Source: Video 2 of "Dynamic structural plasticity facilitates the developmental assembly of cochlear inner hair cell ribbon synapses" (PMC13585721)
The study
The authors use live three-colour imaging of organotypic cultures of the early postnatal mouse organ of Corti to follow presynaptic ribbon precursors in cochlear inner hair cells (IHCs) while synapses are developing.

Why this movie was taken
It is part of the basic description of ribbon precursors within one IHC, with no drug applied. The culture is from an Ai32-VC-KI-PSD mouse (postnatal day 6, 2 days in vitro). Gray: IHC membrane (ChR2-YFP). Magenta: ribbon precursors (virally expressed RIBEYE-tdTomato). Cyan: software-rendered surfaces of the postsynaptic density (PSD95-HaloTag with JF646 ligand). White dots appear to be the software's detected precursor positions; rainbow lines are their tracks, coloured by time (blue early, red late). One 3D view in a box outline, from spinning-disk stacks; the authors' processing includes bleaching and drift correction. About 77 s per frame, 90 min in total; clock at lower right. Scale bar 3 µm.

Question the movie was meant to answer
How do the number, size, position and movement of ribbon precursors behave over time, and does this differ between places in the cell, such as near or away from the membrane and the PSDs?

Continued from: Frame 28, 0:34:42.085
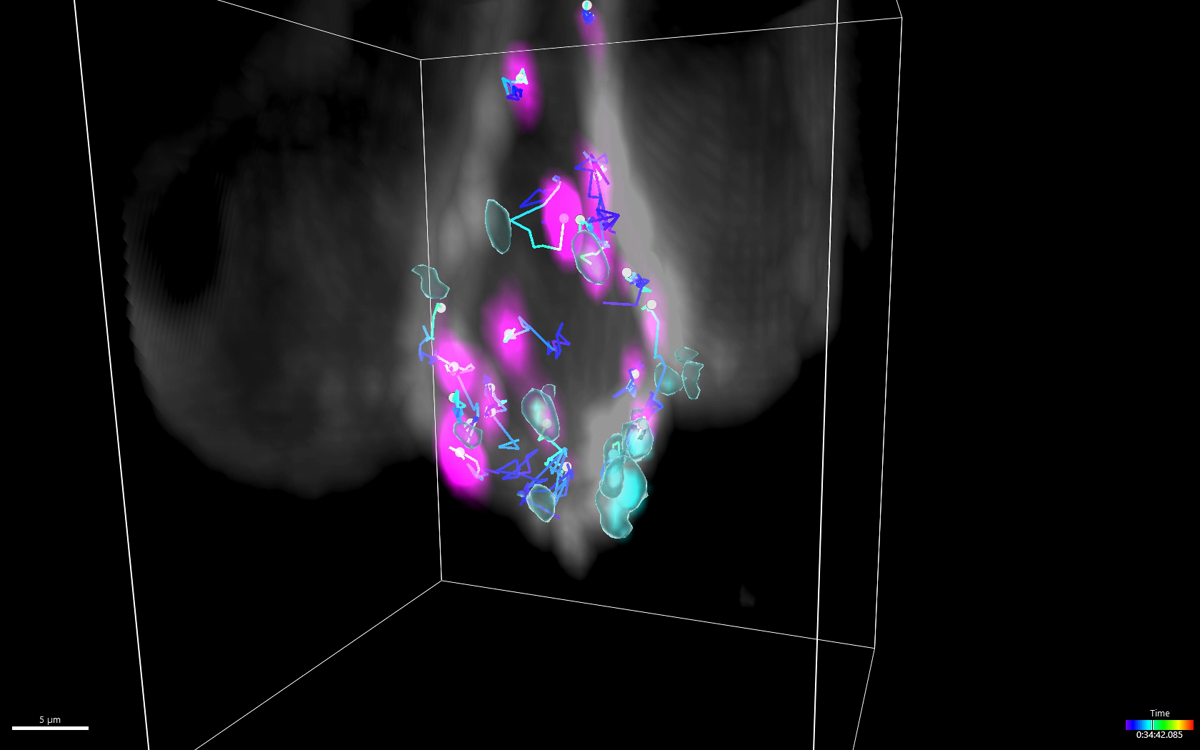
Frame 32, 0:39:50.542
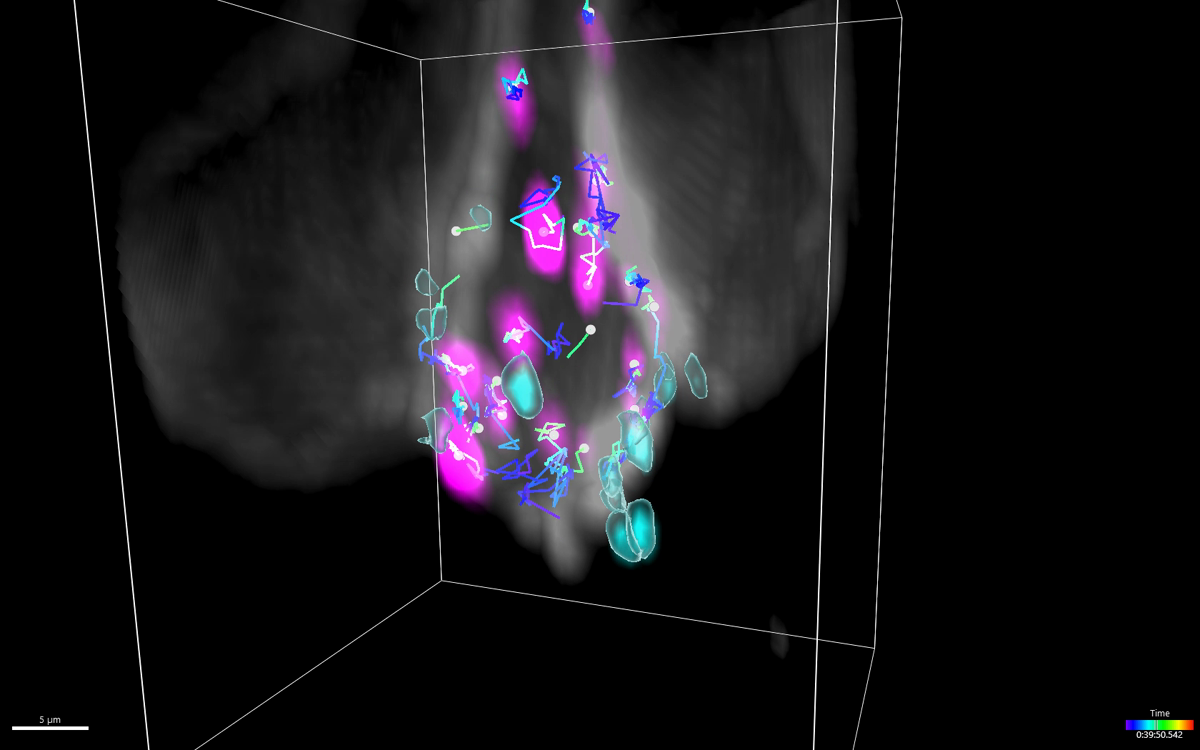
Precursors part again without fusing. The upper central RIBEYE-tdTomato precursor leaves the lateral pair in small steps, about 0.9 µm overall. The brighter pair member slides about 0.8 µm baseward along the membrane while its fainter partner stays higher up and barely moves, so the two stay well apart. Neighbours moving independently argue against bulk flow. Motor pulling is possible, but steps this small could equally be confined diffusion.

The brightest basal and lower central precursors stay nearly still, although PSD outlines near them come and go, so cytoskeletal or scaffold restraint probably matters more than those outlines.

At the base, the brightest PSD95 patch shifts about 2 µm outward, beyond the drawn-out basal membrane, while the nearest precursor moves slightly away, so the two do not look coupled; the bouton may be moving, or labelling may fluctuate. A bright patch overlies the basal cytoplasm and changes shape in every sample, and another appears beside the upper central precursor for one sample only, too briefly for a synapse. New detections with almost no RIBEYE signal, one "running" about 1.4 µm through the cytoplasm, may be noise, so rising counts need not mean new precursors.

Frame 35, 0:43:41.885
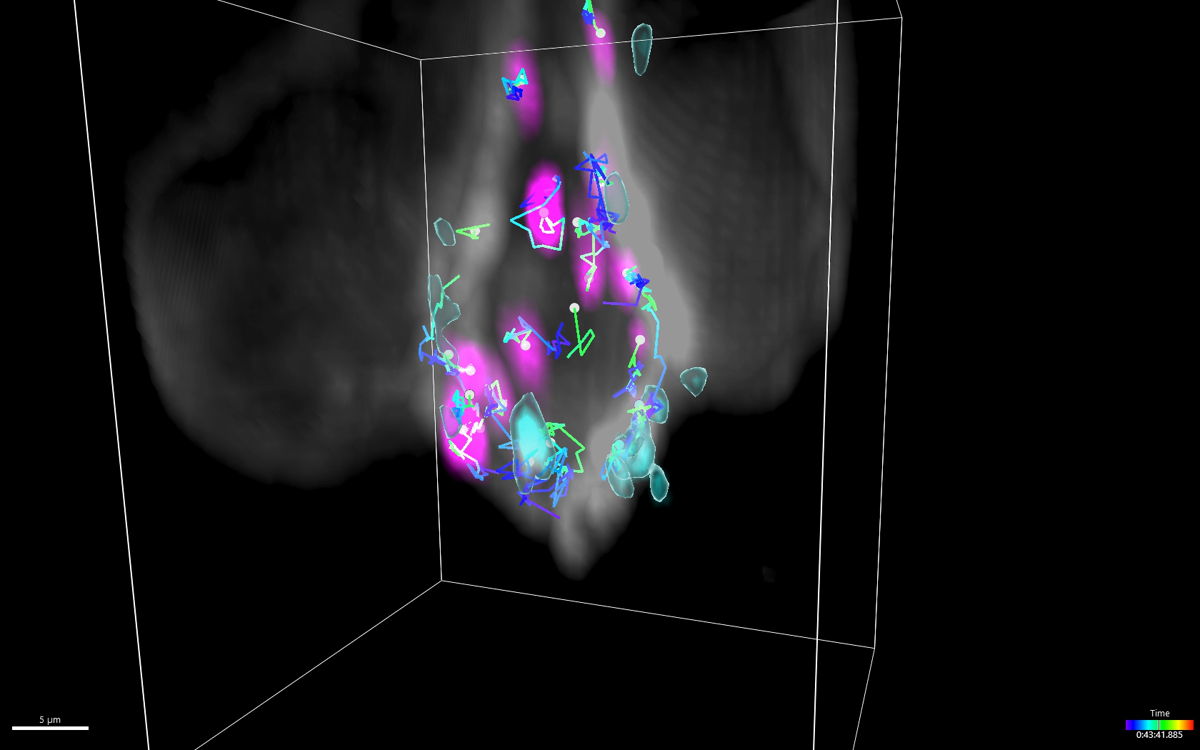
The stalled precursor on the lateral membrane suddenly strengthens: barely detectable in RIBEYE-tdTomato for most of the recording, it becomes a distinct body several-fold brighter in the last sample. Gain of RIBEYE by fusion with an unresolved precursor is possible, but arrival of another from a different depth would look the same. This is the clearest candidate so far for growth, and it must last to count.

The restraint on the brightest basal precursor proves temporary: it moves about 0.9 µm away from the basal tip, mostly early, toward the neighbour above. Their signals blend but keep separate detections, so this is approach rather than proven fusion. It overlaps a PSD outline again, but such overlaps have proved reversible.

The upper central precursor moves about 0.8 µm away from the base, mainly in the last step, while the lower one drifts about 0.6 µm baseward. Opposite directions argue against bulk flow; motor pulling or confined diffusion could each explain it.

A bright PSD95 patch overlying the cytoplasm descends about 2 µm until it covers small basal precursors. The version of this recording without PSD surfaces shows almost no signal there, so a rendering effect is likelier than a moving nerve ending. The cytoplasmic detection still lacks clear RIBEYE and zigzags over about 2 µm, so it remains doubtful.

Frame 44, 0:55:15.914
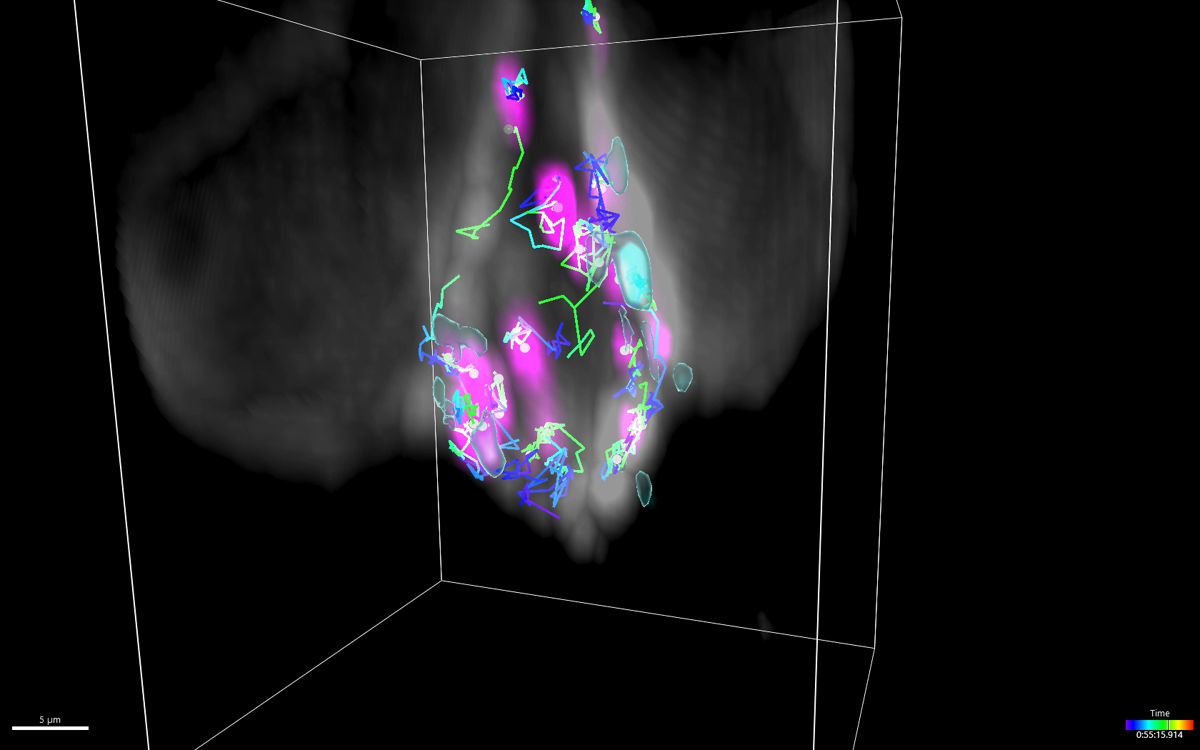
A detected object makes the longest sustained run so far: from the lateral membrane it covers about 4 µm away from the base, over 2 µm of it in the first two samples, then slowing to a stop near the uppermost precursor. Steady heading favours directed transport over diffusion, but almost no RIBEYE-tdTomato marks it, so a faint precursor or noise remains possible. The doubtful cytoplasmic track forks and reaches the lateral pair without a visible travelling precursor; it is missing from the version of this recording without PSD surfaces, so it is probably a linking error.

The strengthened precursor on the lateral membrane keeps its brighter RIBEYE body in most samples, so the change is more than a flicker. Elsewhere along that membrane a second RIBEYE spot, like one seen near 0:20, becomes visible again, perhaps arriving from another depth.

The upper central precursor and the brighter lateral-pair member come into contact for several samples but keep separate detections. The two largest basal precursors likewise crowd together, partly under a persistent PSD outline, with centres still over 2 µm apart; clustering is clearer than fusion.

The bright PSD95 patch over the cytoplasm backtracks and vanishes. Others flare elsewhere, while the outlines at one side of the base mostly drop out in the last sample, too abruptly for synapse loss.

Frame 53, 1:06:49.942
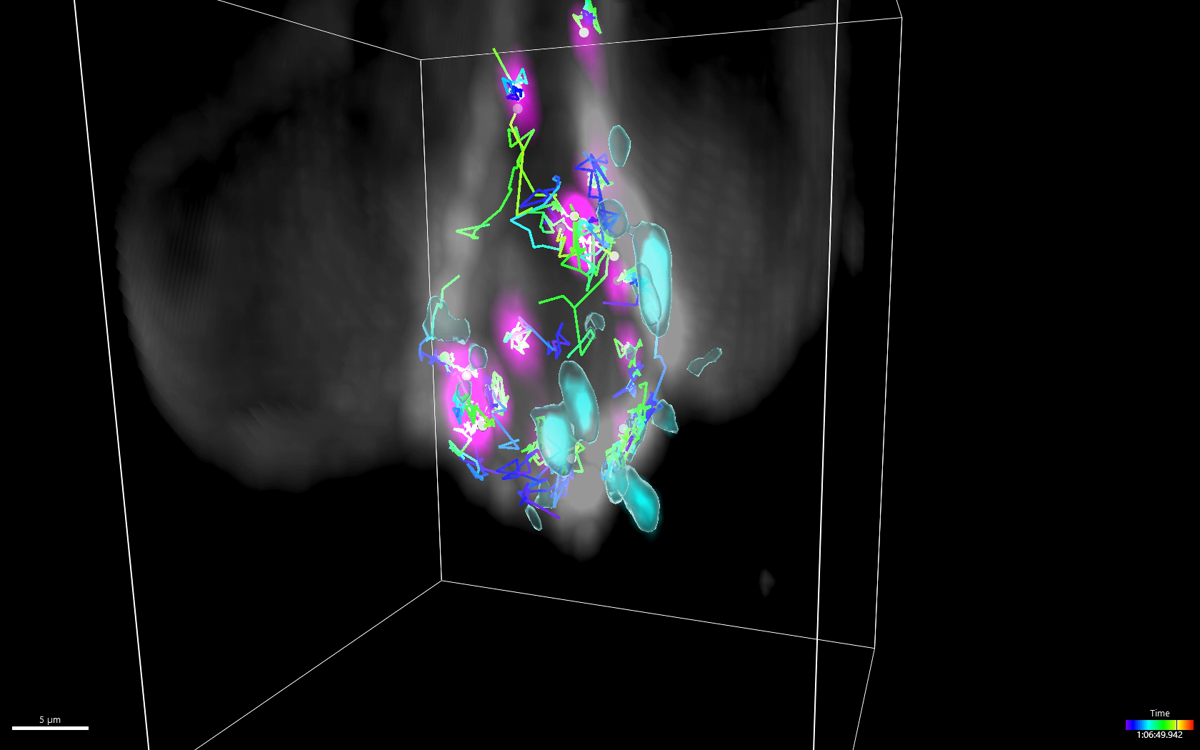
RIBEYE at the base now gathers into one body. From about 0:56 to 1:03 the lower large basal precursor shrinks in projection while the one above enlarges, their combined RIBEYE-tdTomato area changing little. They could be fusing, or the lower one may have climbed nearly 2 µm into overlap in depth; only persistence could favour fusion. The overlying PSD outlines shrink meanwhile, so PSD overlap alone probably does not drive the gathering.

The upper central precursor moves nearly 1 µm toward the lateral pair and touches it. The signals look like one mass, but several detections remain, and from about 1:03 a dim body stands separately at its inner edge. This is crowding, with possible fission, rather than proven fusion. The lower central precursor stays within about 0.5 µm, trailing a faint RIBEYE streak toward the base for several samples.

The nearly RIBEYE-free track that reached the uppermost precursor now jumps 2-3 µm baseward and back within a few samples. This weakens my directed-transport reading of that run and favours noise or linking errors.

A bright PSD95 patch persists along the lateral membrane beside the strengthened precursor, a more credible contact than the flickering outlines, though it changes shape. Bright patches over the basal cytoplasm appear only in the last samples, and a basal patch on the same side shifts outward about 2 µm; moving nerve terminals or unstable labelling could explain either.

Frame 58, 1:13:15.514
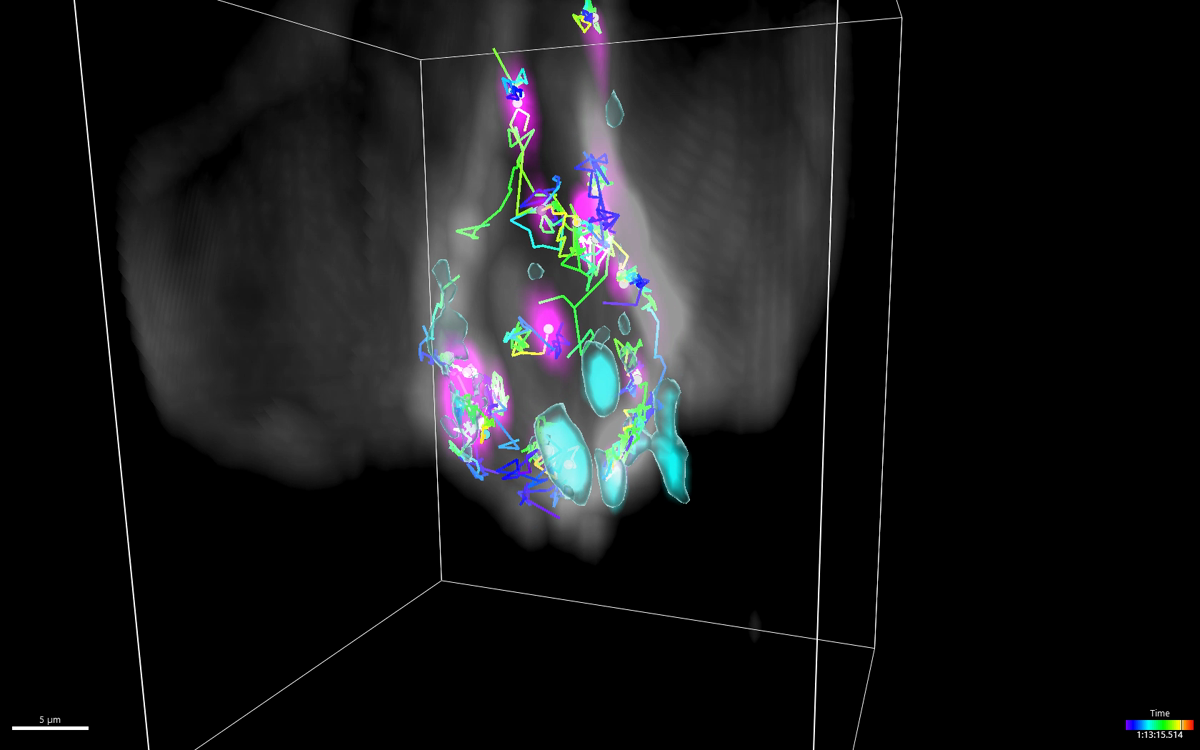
The lower central precursor leaves the position it took up around 22 min. Its RIBEYE-tdTomato body dips slightly baseward, shifts about 1.3 µm back toward its starting side over several samples, largely in one step, then moves about 0.9 µm away from the base. My "new pocket" thus held it for nearly 50 minutes but reversibly. Its signal almost doubles as it leaves, so the move may include depth, or it may have gained RIBEYE. Brief motor engagement or a relaxing cytoskeletal cage could explain the release.

The crowd beside the lateral membrane loosens. The dim body at its inner edge moves out to nearly 2 µm from the bright remainder and stays clear of it for three samples. Neighbouring precursors coming apart and fission both remain possible, because identities cannot be traced through the contact. The large basal body hardly moves and stays single.

The lateral PSD95 patch I called more credible shrinks, then leaves its place within two samples. Without the rendered surfaces, similar signal reappears about 2 µm farther baseward along the membrane, so it may have shifted rather than vanished, but it was not a stable contact. Basal patches merge, split and shift by micrometres between samples; moving nerve terminals or unstable labelling both remain possible, and precursor motion shows no matching pattern.

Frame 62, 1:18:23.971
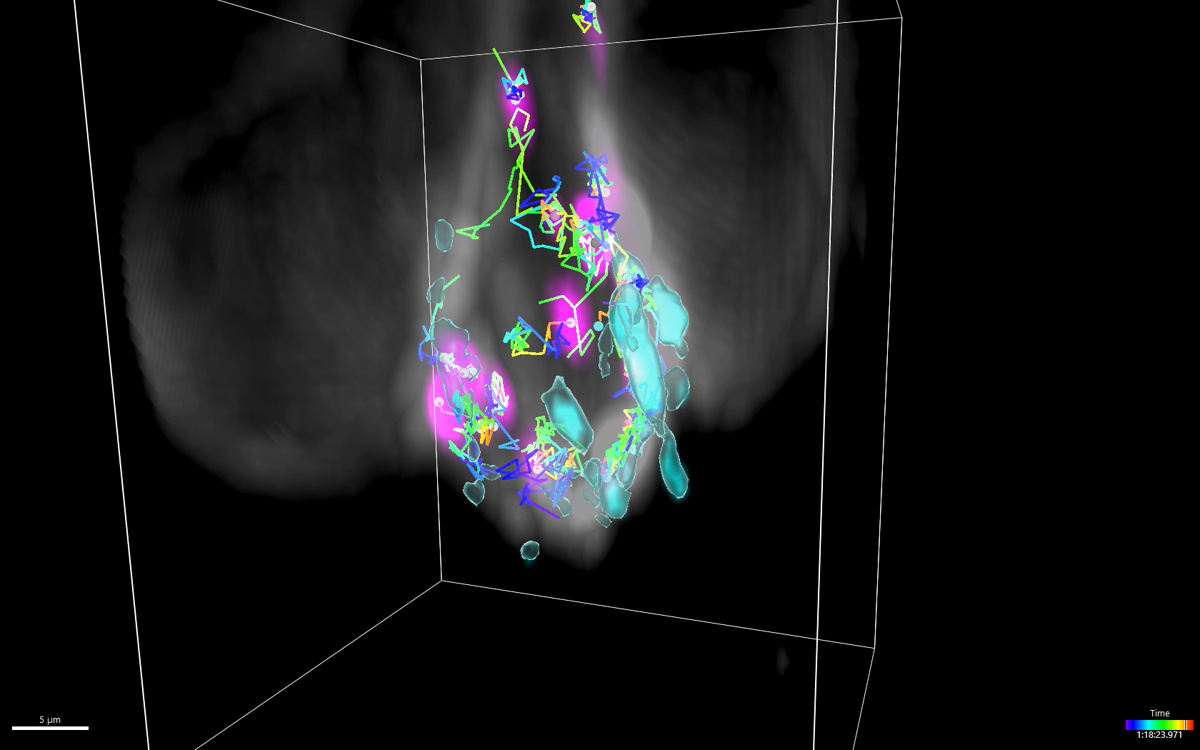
Postsynaptic signal and precursors keep going separate ways. The large basal PSD95 patch climbs 2-3 µm away from the tip, merges with its neighbour, and is later replaced by a smaller patch. The small RIBEYE-tdTomato precursor beneath it stays within about 1 µm, so that overlap was not a mechanical link. PSD95 signal meanwhile builds up along the lateral membrane, ending as a long patch. Moving nerve terminals could explain this, but merging and splitting between samples makes unstable labelling equally plausible, and synapse formation would need lasting signal.

The large basal body, single in projection since about 1:03, separates at about 1:17 into two side by side as its larger part swings roughly 1 µm outward. The two have about the projected areas of the large precursors that had joined, so they probably passed over one another; a union that split again is less likely but not excluded.

The lower central precursor rests for three samples, then steps about 0.9 µm toward the lateral membrane, continuing its earlier return. Pause-and-step motion suits intermittent motor pulling, or escape from a loose cage. The newly detected track beside the lateral membrane lacks clear RIBEYE signal and remains doubtful.

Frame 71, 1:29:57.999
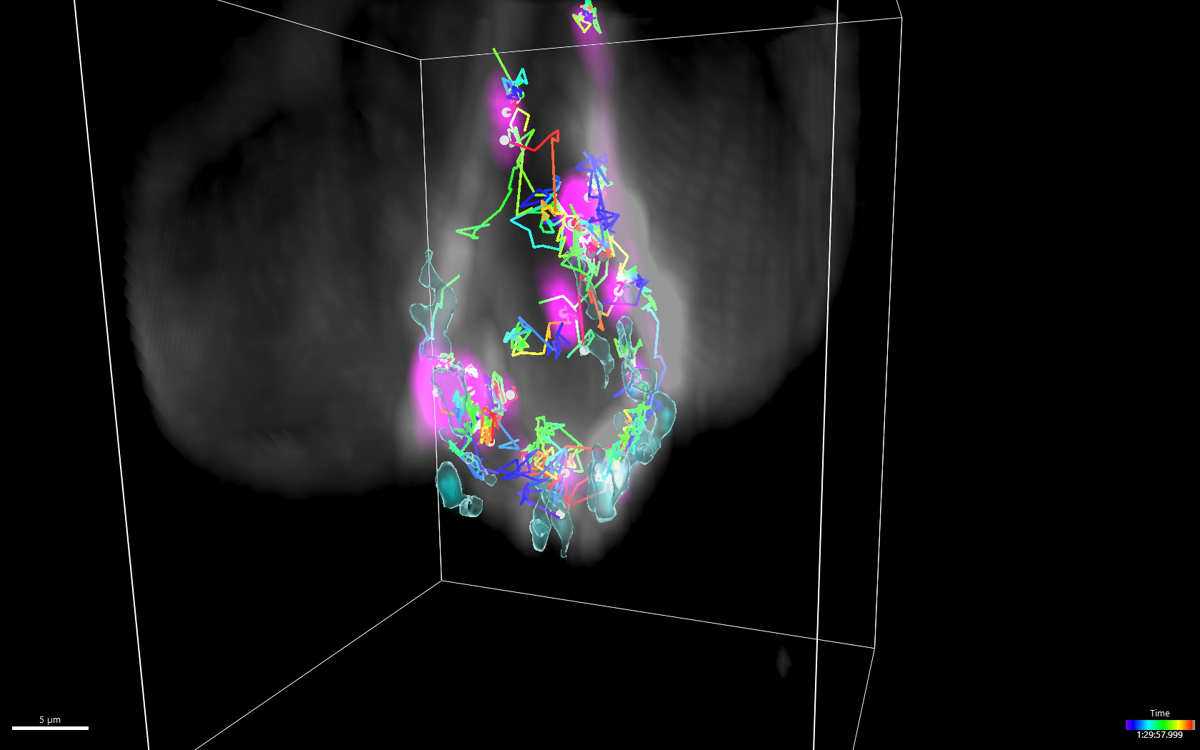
A dim precursor leaves the lateral-pair region and ends beside the uppermost one, this time with visible RIBEYE-tdTomato. At about 1:22 the dim body at the inner edge of that crowd disappears in the same sample as a spot appears about 3 µm farther from the base, which supports the track's single long step. The spot waits there for several samples, then crosses about 1.6 µm sideways in two and rests again. Such a run and pause suits intermittent motor transport, here away from the synaptic base, though fast diffusion is possible. It ends about 1 µm from the uppermost precursor with separate detections, so the meeting is not proven fusion.

The long lateral PSD95 patch collapses within two or three samples and stays mostly gone, which argues against the synapse formation I considered and favours unstable labelling or a moving terminal. The strengthened precursor beside that membrane is again visible, so its brighter state has outlasted several PSD95 patches. The large basal cluster looks solid here, but two bodies side by side can still be told apart without the surfaces, with one small body at the inner edge. The lower central precursor shifts under about 1 µm.

After 90 minutes, this cell shows repeated encounters and reversals but no proven fusion or lasting PSD capture. Slower maturation could escape this window.

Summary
Inner hair cells build ribbons from RIBEYE precursors. Earlier live imaging found these partly on microtubules, often fusing and splitting (PMC11042220). At 0:00 this cell held unequal precursors from its middle to its base, some beside PSD95 patches. Most then moved by pauses, steps of about 1-2 µm, and reversals. From 0:03 a small precursor travelled to the lateral membrane and stalled there; near 0:43 it became several-fold brighter and stayed so in most samples. From 0:10 large central ones also stepped. Meetings beside the lateral membrane (0:03-0:18) separated, and a later crowd there (0:59-1:13) kept several detections and shed a dim body, which apparently left toward the uppermost precursor at 1:22. The lower central precursor relocated near 0:22, stayed almost 50 minutes, then moved back from 1:10. At the base, the two largest precursors became one body in projection by 1:03 and lay side by side from 1:17, the larger about 3.5 µm farther from the tip than at the start. PSD95 patches flared, shifted and vanished without matching precursor movement. Motor transport and confined diffusion both remain possible.

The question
This movie answers partly. Movement is clearest: precursors are intermittently mobile and often reverse, both in the cell's middle (0:10-0:12, 0:29-0:34) and at the base (0:07-0:18). Steps of 1-2 µm per 77 s fall between the averages reported for microtubule-associated and free precursors (PMC11042220), so speed does not identify the mechanism. PSD overlap does not reliably hold precursors here, and no consistent membrane or PSD effect on mobility is evident by eye; another movie of the same study, Video S6, does show one held at a PSD for about 43 minutes. Position changes little overall, except for the basal gathering (compare 0:00, 1:03 and 1:29). Number is unresolved, because touching bodies merge or split as detections and some tracks carry almost no RIBEYE signal. Size is mostly unresolved: RIBEYE signal falls across the cell, abruptly near 0:27, and the two large basal bodies had similar projected areas before joining and just after separating. The brightened lateral precursor is the best growth candidate. A regional difference needs the measured 3D distances and more cells. My distances use the stated 3 µm bar, which the unrendered version supports; the printed 5 µm would make the cell about 16 µm wide.

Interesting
First, the two largest basal precursors became one body for about 14 minutes and then separated (1:03, 1:17). In zebrafish, precursors were called fused when they stayed unresolved for 5 minutes or more (PMC12286606); this pair would have passed that test in projection. I am fairly sure of the separation, not of whether they had mixed or merely passed in depth. Photoconverting one RIBEYE body would test mixing, and live bassoon labelling would test for a shared scaffold.

Second, the lower central precursor's long stay and return suggest that places far from clear PSDs also hold precursors reversibly. Opposing motors or a loose cytoskeletal cage could do this. The displacement is fairly certain, the mechanism a guess. Faster imaging with labelled microtubules, plus nocodazole or kinesin and dynein inhibition, would separate these.

Third, PSD95 patches move micrometres within minutes (0:39-0:43, 1:13-1:29), and one over the cytoplasm (0:36-0:44) is nearly absent when the same recording is shown without surfaces. Nerve terminals might be exploring the immature cell, but unstable labelling, rendering or segmentation is likelier, so confidence is low. Labelling terminal membranes and a glutamate receptor alongside PSD95, with fixed-tissue controls, would test it.

